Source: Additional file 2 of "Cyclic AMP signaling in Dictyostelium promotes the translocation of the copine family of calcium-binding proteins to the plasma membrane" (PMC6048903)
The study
The authors express GFP-tagged versions of five copines, a family of calcium-dependent phospholipid-binding proteins, in Dictyostelium discoideum amoebae and study where they are in the cell and what they bind.

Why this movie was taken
It is one of a series testing each tagged copine with a natural stimulus, cAMP. Live wild-type axenic (NC4A2) cells express copine A with GFP at its N-terminus (GFP-CpnA, green; the only marker). Cells were starved for 1 h, pulsed with 50 nM cAMP every 6 min for 5 h, plated in buffer with 2 mM caffeine (blocks their own cAMP synthesis) and 2 mM calcium, then stimulated globally with cAMP solution (5 µM). Single panel, laser scanning confocal, 60x oil objective; one image every 3 s, 21 frames (about 1 min), played at 2 frames per second. No clock or scale bar is visible in the frames seen; whether the first frame precedes stimulation is not stated.

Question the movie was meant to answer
Does the distribution of GFP-CpnA within the cell change after cAMP is added, and if so where, when and for how long?

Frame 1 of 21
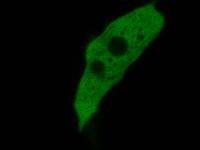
This is one Dictyostelium amoeba, starved and pulsed with cAMP until it is competent to aggregate. In such cells, cAMP binds a surface G-protein-coupled receptor, chiefly cAR1, and within seconds triggers actin, phosphoinositide and calcium responses, the last including calcium entry from outside. Caffeine suppresses the cell's own cAMP relay, so the added dose should dominate, and the buffer supplies calcium. Copines carry two C2 domains, which bind acidic phospholipids when calcium rises, followed by an A domain thought to bind proteins. GFP-CpnA should therefore report whether the stimulus drives copine A from cytosol to membrane, and to which membrane.

For now, copine A appears mostly soluble: GFP-CpnA fills the cytoplasm with no bright rim at the plasma membrane or around internal compartments. It is brightest in the tapered end, which holds no visible organelles, and dimmer between the large compartments. That fits resting cytosolic calcium. The exact moment of stimulation is not shown, but companion movies in this series are described as recorded after cAMP was added, so this is probably an early, pre-calcium moment rather than an unstimulated baseline. The protein is excluded from two large round compartments and several small ones; the large ones are probably vacuoles, but without a second marker one could be the nucleus. The cell is elongated, with one broad end and one tapered end, as expected of a polarised, developed amoeba; shape alone does not say which end leads.

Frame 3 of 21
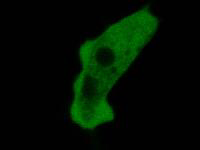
The cell is pushing cytoplasm into its tapered end, which within 3 s swells into a blunt, two-lobed protrusion that persists. A smaller bulge then rises on one flank beside the larger vacuole-like compartment. Both large compartments shift toward the swelling end while the opposite end draws in slightly, so the tapered end now looks like the front. Actin assembly probably drives these pseudopods, with rear contraction helping the flow, though actin is not labelled and the fast, smooth flank bulge could instead be a pressure-driven bleb.

Copine A is brighter in both front lobes and the bulge than in the cell body. By 6 s GFP-CpnA forms a broad band under the front margin, about a third brighter than the mottled core it surrounds, and the band continues as a narrow strip past the second compartment. The band is too wide for a membrane line and the rear half has none. Organelle-poor cytoplasm pressed outward by the advancing core is the likeliest cause; weak binding to cortical actin is another, since copine A binds actin filaments in calcium in vitro [PMC6679068]. The second compartment becomes elongated and blurred, either deforming or leaving the focal plane.

So there is no convincing membrane translocation yet. This activity could be ordinary migration or an early cAMP response.

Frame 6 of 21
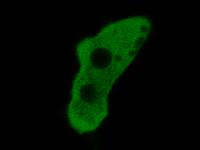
The cell keeps creeping the same way: over 9 s the former tapered end edges forward while the opposite end withdraws further and loses its thin tip, which supports reading them as front and rear. At the front, the side lobe persists at first and is then absorbed within the last 3 s, leaving one rounded end. Actin turnover in front and myosin II contraction behind probably drive this. The flank bulge persists.

Copine A still shows no thin rim at the plasma membrane or around any compartment. GFP-CpnA keeps its broad band under the front margin, still about a quarter brighter than the mottled, probably organelle-containing cytoplasm behind it at 15 s, and the flank bulge is similarly bright. Because the band stays confined to the front and the bulge instead of encircling the cell, organelle exclusion or thickness explains it better than a cell-wide membrane response, though weak cortical binding cannot be ruled out.

Several small GFP-free vacuoles come into view along the rear margin. They could be contractile vacuole bladders, often found at the rear, or endosomes; the larger compartment also widens slightly, by filling or a focus shift. The second compartment is round again, so its elongation was temporary.

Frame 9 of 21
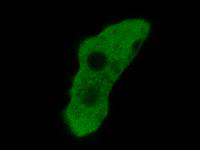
The cell still crawls without recruiting copine A to membranes: GFP-CpnA shows no rim at the plasma membrane or around a vacuole, 24 s into the movie. The earlier band under the front margin disappears as the cytoplasm just behind it brightens to match, so the whole front is now filled evenly, as mobile organelles moving out would allow; a membrane rim would not fill inward like this. In other work, cytosolic calcium peaks about 12 s after uniform cAMP [PMC13696953], and companion cells of this series carrying GFP-tagged copines B, C or F show clear rims by 24 s. If cAMP was added near the start here, copine A's response is absent or too weak to see; if later, this is still baseline.

The front narrows to a blunt point and advances a little, then spreads a faint fringe along one side, probably a thin pseudopod edge. The flank bulge flattens and the rear end draws in slightly, as myosin II contraction could produce.

Most small vacuoles along the rear margin fade over 9 s, while one enlarges, then flattens against the plasma membrane. Contractile vacuole bladders filling and emptying could do this, but so could focus drift. The larger compartment moves forward and shrinks slightly. The second again blurs and loses contrast, so its earlier rounding did not last; it is probably slipping out of focus, rather than admitting copine A.

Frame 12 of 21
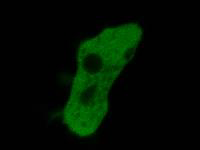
The cell shortens: over 9 s its rear keeps drawing in while the front barely advances and rounds off. Myosin II contraction without matching front extension would do this. Global cAMP is known to make developed amoebae briefly stop and "cringe", but such a pause also occurs in ordinary crawling, and the stimulation time is unknown.

Where the fringe lay beside the front, the cell now extends a thin, faint process that persists, and a second hazy projection appears farther back on the same flank by the end. These are probably filopodia or thin pseudopod edges partly out of focus.

Copine A remains cytosolic at 33 s, with no sustained rim at the plasma membrane or vacuoles. The second compartment regains contrast and becomes teardrop-shaped, supporting a focus shift rather than copine A entry. The vacuole against the rear margin persists and looks rounder, so its earlier flattening was not complete emptying. Tiny GFP-free spots appear near the front, probably small vesicles entering the focal plane.

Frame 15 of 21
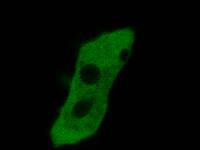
The cell resumes crawling and turns slightly: its rounded front flattens within 3 s, then pushes a broad, angular pseudopod from the corner where the thin process stood, probably by renewed actin assembly. That process is no longer distinct, perhaps absorbed or out of focus. The rear keeps drawing in and both large compartments move forward, so the cell lengthens again. The earlier shortening thus looks more like a pause in crawling than a sustained cringe.

Copine A fills the new pseudopod more brightly than the mottled cytoplasm behind it, but GFP-CpnA is spread through the lobe, with no rim at its edge. Organelle exclusion still explains this best. No vacuole gains a rim either, so at 42 s there is no visible membrane recruitment.

The second compartment blurs briefly, then returns larger and darker, again favouring a focus shift over copine A entry. The vacuole at the rear margin becomes darker and better defined, through filling or focus, with no sign of it emptying.

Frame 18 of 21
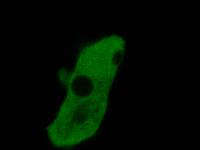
The cell keeps hauling its body forward, mainly by contracting the rear: over 9 s the rear end narrows and draws in steadily, and both large compartments travel toward the front. The front gains little ground as its angular pseudopod rounds off, with only a small point left at one corner, so rear myosin II contraction probably outpaces new actin-driven extension. On the flank beside the larger compartment, the earlier hazy projection becomes a distinct rounded knob within the last 6 s, either a growing side pseudopod or one moving into focus.

Copine A's bright zone at the front shrinks as mottled cytoplasm moves into the lobe: GFP-CpnA that filled the pseudopod is left as a band along the leading margin, still about a fifth brighter than the cytoplasm behind it. The front as a whole also dims while the rear does not, so this is local crowding by organelles or a focus change, not bleaching. As before, the band is broad and stops behind the front, which again favours organelle exclusion, with weak cortical binding less likely. GFP-CpnA fills the knob only dimly and forms no sustained rim on the plasma membrane or vacuoles at 51 s.

The second compartment fades abruptly in the last 3 s while the larger stays sharp, so it probably moved out of the focal plane by itself. The rear vacuole enlarges slightly and shows no emptying.

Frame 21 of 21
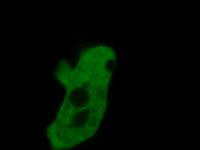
The cell builds a second pseudopod on its flank while hauling its rear in faster than before. Over 9 s the dim knob becomes a broad lobe joined by a wide base to the body, so growth now explains it better than a focus shift alone; local actin assembly probably drives it. The rear shortens and rounds, but the front reaches the edge of the imaged area, so its advance can no longer be judged.

Copine A spreads through the new lobe without lining it. At the front, GFP-CpnA stays brightest in a band at one corner of the leading margin, while the front half as a whole is now dimmer than the rear. As the two large compartments close on each other, the cytoplasm between them narrows to a thin bridge. It stands out against the dark compartments but is no brighter than ordinary cytoplasm, so it is not a vacuole rim.

The second compartment darkens again, supporting a focus shift. A small GFP-free pocket now abuts the larger one, perhaps a neighbouring vesicle, with no clear fusion. The rear vacuole shrinks slightly, through partial emptying or focus.

By 60 s, no sustained membrane recruitment is visible in this cell. If recording began soon after cAMP, as the companion movies are described, the whole minute in which the other tagged copines gain and largely lose their rims has passed without one here.

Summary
In starved, cAMP-pulsed Dictyostelium, cAMP acts through surface receptors, chiefly cAR1, to trigger actin, phosphoinositide and calcium responses; calcium peaks about 12 s after uniform cAMP [PMC13696953]. Copine A's C2 domains can bind acidic phospholipids when calcium rises, so GFP-CpnA should leave the cytosol for membranes if that signal reaches it.

Here the amoeba mainly crawls. At 0 s it is elongated, and from 3–6 s its tapered end swells into the front. The rear withdraws throughout. From 24 to 33 s the front stalls, so the cell shortens by about 7%. By 42 s it has pushed out an angular front pseudopod and regained its length, so the shortening looks more like a pause than a sustained cringe. From about 45 s a flank knob grows, becoming a broad second pseudopod by 60 s while the rear rounds up and retracts fastest. Actin assembly and rear myosin II contraction probably drive these movements.

Copine A stays largely cytosolic. GFP-CpnA is brightest in the organelle-poor pseudopods, narrows to a broad band under the front margin when mottled cytoplasm moves in (6–15 s and again from 48 s), and is excluded from vacuole-like compartments.

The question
No redistribution of GFP-CpnA to membranes is visible in this cell. The plasma-membrane zone stays at 0.81–0.88 of the brightness just inside it, close to the 0.79–0.86 of a companion cell expressing GFP alone. In companion cells the same ratio peaks at about 1.2 for GFP-CpnB, 1.3 for GFP-CpnC and 1.5 for GFP-CpnF, each with a thin rim round most of the cell between about 9 and 45 s. The slightly higher values here, at 6–15 s, come from the broad bands at the front and flank, which spare the rear; organelle exclusion explains them best. Weak cortical binding is possible, because copine A binds actin filaments in calcium in vitro [PMC6679068]. The thin bridge between the two large compartments at 57–60 s is no brighter than ordinary cytoplasm.

The movie therefore gives no site, time or duration for a response. The moment of stimulation is not shown, but companion movies are described as recorded after it, so the expected window was probably covered. A response under 3 s, a weak one, or one outside the recording would be missed. Earlier work also saw no change in GFP-CpnA after global cAMP, but found spontaneous membrane binding lasting about 1–10 s in a few cells starved for 4–8 h [PMC1327671]. One cell cannot show that copine A never responds: the companion cell with GFP on the other end of copine A has a thin, partial rim at about 9–12 s.

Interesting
1. A vacuole stays against the rear margin from about 15–18 s to 60 s without clearly emptying, and it gains no copine A rim. It could be a contractile vacuole bladder; cells lacking copine A make abnormally large contractile vacuoles that expel slowly [PMC7262877]. Its persistence is fairly certain, its identity is not. Co-expressing a contractile vacuole marker such as dajumin, with faster z-stacks, would test this.

2. The second large compartment repeatedly blurs and changes shape while the larger one stays sharper. It could be the nucleus or a vacuole drifting through focus, or a compartment deformed by cytoplasmic flow. I favour focus drift, with moderate confidence. A DNA dye, an endosomal marker and z-stacks would separate these.

3. A flank pseudopod grows while the original front persists. Uniform cAMP might weaken a single-front bias, but the pseudopod-linked actin phase is reported at about 20–25 s [PMC3795335], earlier than this one, and ordinary pseudopod splitting is equally plausible, so confidence in a cAMP effect is low. Imaging an F-actin reporter in many cells after timed cAMP or buffer addition would test it.

